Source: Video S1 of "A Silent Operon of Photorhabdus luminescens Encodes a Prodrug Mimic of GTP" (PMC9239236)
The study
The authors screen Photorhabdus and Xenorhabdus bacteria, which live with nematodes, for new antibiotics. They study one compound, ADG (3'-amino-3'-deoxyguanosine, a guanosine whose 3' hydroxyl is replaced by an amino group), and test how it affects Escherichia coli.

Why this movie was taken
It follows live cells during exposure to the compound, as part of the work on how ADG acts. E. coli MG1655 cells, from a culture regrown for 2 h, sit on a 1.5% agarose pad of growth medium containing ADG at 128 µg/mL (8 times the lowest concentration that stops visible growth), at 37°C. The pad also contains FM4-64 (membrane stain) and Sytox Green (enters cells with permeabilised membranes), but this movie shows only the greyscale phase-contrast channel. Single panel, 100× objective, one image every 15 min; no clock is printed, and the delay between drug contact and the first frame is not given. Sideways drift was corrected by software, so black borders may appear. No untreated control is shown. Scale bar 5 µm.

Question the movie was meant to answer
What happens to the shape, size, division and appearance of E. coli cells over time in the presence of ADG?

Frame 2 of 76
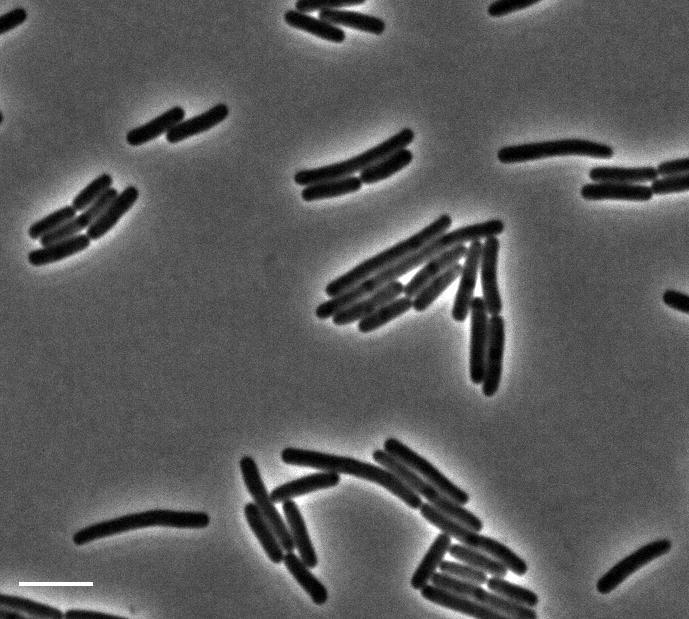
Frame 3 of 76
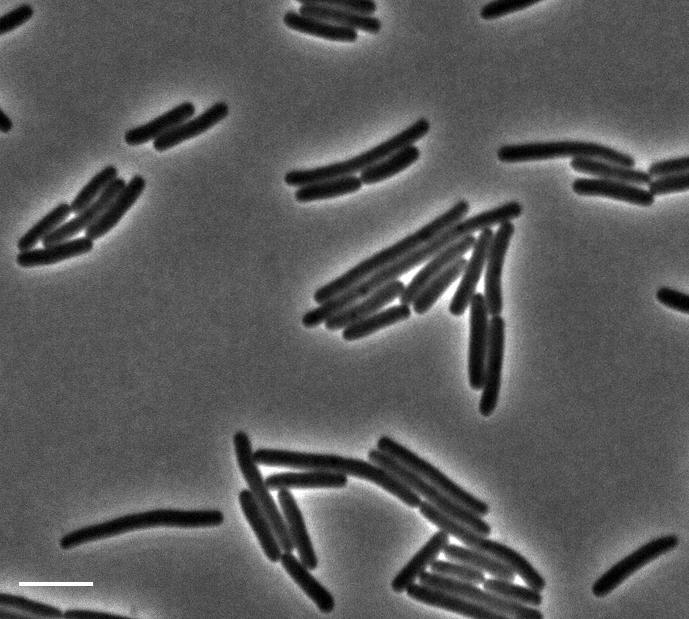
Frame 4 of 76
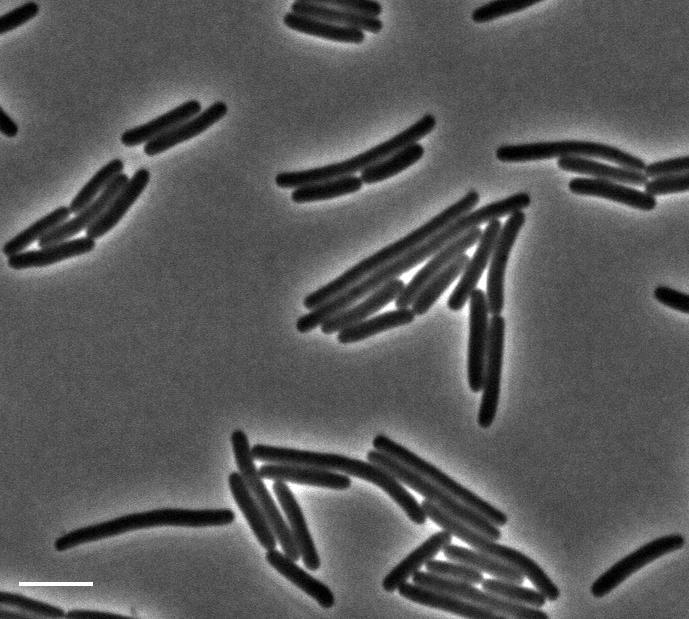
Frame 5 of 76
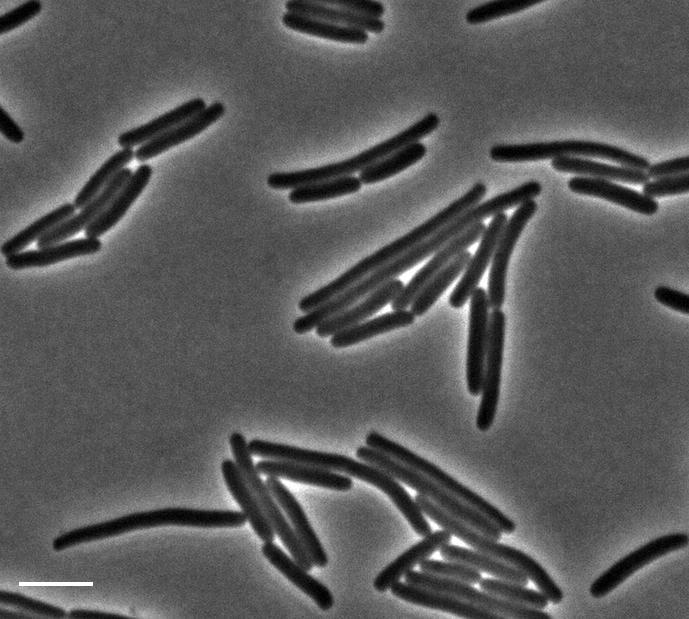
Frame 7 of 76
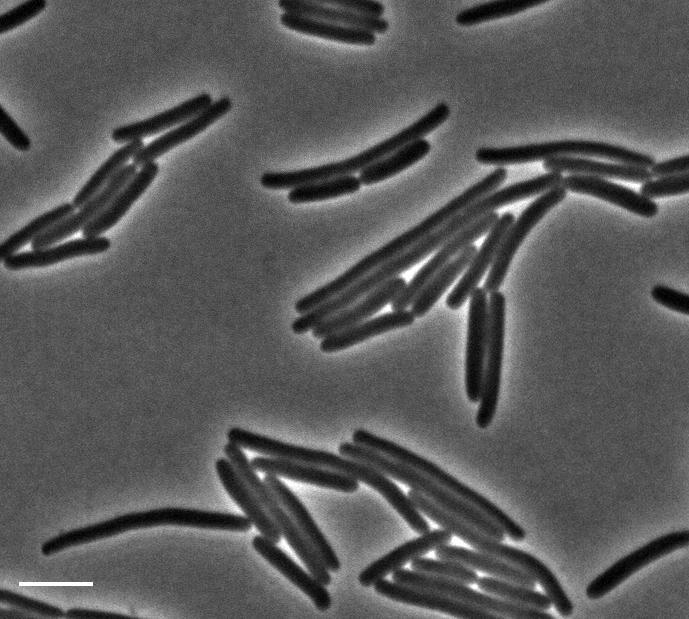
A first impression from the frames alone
Filamentation instead of run-out division, hinting at a guanine-nucleotide effect beyond RNA chain termination. Seen: after frame 2 no clear septation is visible, yet rods keep ordered side-wall growth for hours (lone rod about 9 to 17 µm, width constant). Established: general transcription blockers such as rifampicin usually leave E. coli short, with limited growth after the block; filaments more often follow DNA damage or division failure. FtsZ is a GTPase, ppGpp carries its second phosphate group on the 3' oxygen that ADG lacks, and ppGpp-null E. coli tend to be elongated. Inference: besides or instead of terminating RNA, ADG nucleotides might disturb FtsZ, ppGpp synthesis or DNA precursor supply. Partial transcription inhibition with selective loss of division proteins is still possible.

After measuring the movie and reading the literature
ADG-treated E. coli lengthen without dividing
In one movie of E. coli under the antibiotic ADG, none of the 10 cells that could be followed clearly divided after the second frame, and all three that were measured lengthened; the authors already report this and suggest interference with the division protein FtsZ, although partial loss of RNA synthesis could also cause it.

The tests that would settle the cause (matched partial rifampicin, purified FtsZ with ADG-TP, ppGpp measurement, SOS reporter, drug-free pad) cannot be run from this single phase-contrast movie. What follows establishes the behaviour, not its mechanism.

The first reader saw correctly. At least three cells complete division between frames 1 and 2. After that, 0 of 10 cells whose outlines can be followed to frame 18 divide. Inner cells of the stacks are not in this count; one inner pair stays ambiguous. All three measured rods lengthen. The lone rod near the scale bar, which is also the 'isolated filament', grew from 6.3 µm to 9.1 µm at frame 2 and 17.2 µm at frame 12 (repeated).

Several measurements limit the claim. Elongation fell from 1.45 per hour to 0.40 per hour by the third interval and to about zero after frame 12: growth runs down over about three hours. Width was constant in one of three measured rods; another widened slightly by a cruder measure. Some short cells grew much less. Side-wall growth as such was not tested.

The interpretation, that a guanosine analogue disturbs division through FtsZ as well as ending RNA chains, is the authors' own. They cite this movie for elongation, infer impaired division, and show that FtsZ-GFP lacks rings after one hour in ADG, whereas rings remain with cephalexin or no drug. Their Discussion proposes interference with FtsZ polymerisation and further GTP-using targets. They say direct binding is untested.

The reader's argument is weaker than it looks. It took filaments as evidence against an RNA target. Yet knockdown of the RNA polymerase gene rpoC gave the strongest filamentation in an E. coli essential-gene screen, median above 14 µm. ADG inhibits RNA synthesis only partly, about 38% of rifampicin's effect, and Fig. 6 has no rifampicin arm. Unaffected protein incorporation speaks somewhat against this route, but was measured at 2x MIC, not the 8x MIC used here. I rate partial transcription failure and direct FtsZ interference as comparably likely.

The ppGpp idea is the only element I did not find in the paper. ppGpp-null cells are longer and partly filamentous, through indirect effects on transcription; nothing here tests it. DNA damage is less likely, again from 2x MIC data. Fig. S6, which shows this experiment, could not be displayed; only its legend was read.

The observation is real, and both it and its main interpretation are already published with it.

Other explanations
1) ppGpp shortage. For: ppGpp0 E. coli average two-fold longer, with filaments averaging 22 µm; ADG lacks the 3' oxygen (chemistry). Against: that effect is attributed to indirect transcriptional change in steady growth, whereas here division stops within about 15-30 min of frame 1 (drug-contact delay unknown). Untested. About 8%. 2) SOS/SulA or impaired DNA precursors. For: ciprofloxacin look-alike in Fig. 6. Against: DNA incorporation inhibited only about 1% relative to ciprofloxacin, but at 2x MIC, not the 8x MIC here. Untested. About 8%. 3) Pad, dye or phototoxic effect without drug. No drug-free movie; against: ADG cells elongated with no rings after liquid treatment, beside untreated cells in Fig. 6. About 5%. 4) Display artefact or drift: length changes span over 100 pixels in the lone rod. About 1%. Rivals 1 and 2 sit within the 20% for other causes; 3 and 4 concern whether the effect is due to ADG or real at all.

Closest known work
Nearest: PMC9239236 (source, opened): same movie, same elongation reading, same FtsZ/GTP-mimic and multi-target proposal. Left as new: only the elongation-rate time course, a small refinement, and the untested ppGpp idea. PMC8510551 (opened at passages): rpoC knockdown gives the strongest filamentation in its screen and it cites an RNA-polymerase-targeting cyclopeptide (microcin J25) in that context; genetic rather than drug-based, but it removes the premise that filaments argue against an RNA target. PMC10746185 (opened at passages): ppGpp0 cells elongated and partly filamentous through indirect transcription effects; no nucleoside drug. PMC5061873 (opened at passages): FtsZ-deprived filaments; depletion, not drug. PMC12262249 (opened at passages): division knockdowns lengthen without growth change, replication knockdowns lengthen and grow slower.

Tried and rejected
Global thresholding could not segment packed clusters, so no whole-field cell count is reported. Lone-rod lengths in frames 5-7, 28, 34 and 58 rejected because of contact merging. Lower-right rod after frame 4 rejected because it touches the edge. Dark dots in frames 1-3 considered as septa or aborted constrictions; read as contact or overlap contrast because most are gone by frame 4, though not proved. Searches for a rifampicin time-lapse and for guanine-nucleotide depletion blocking division gave no direct match.

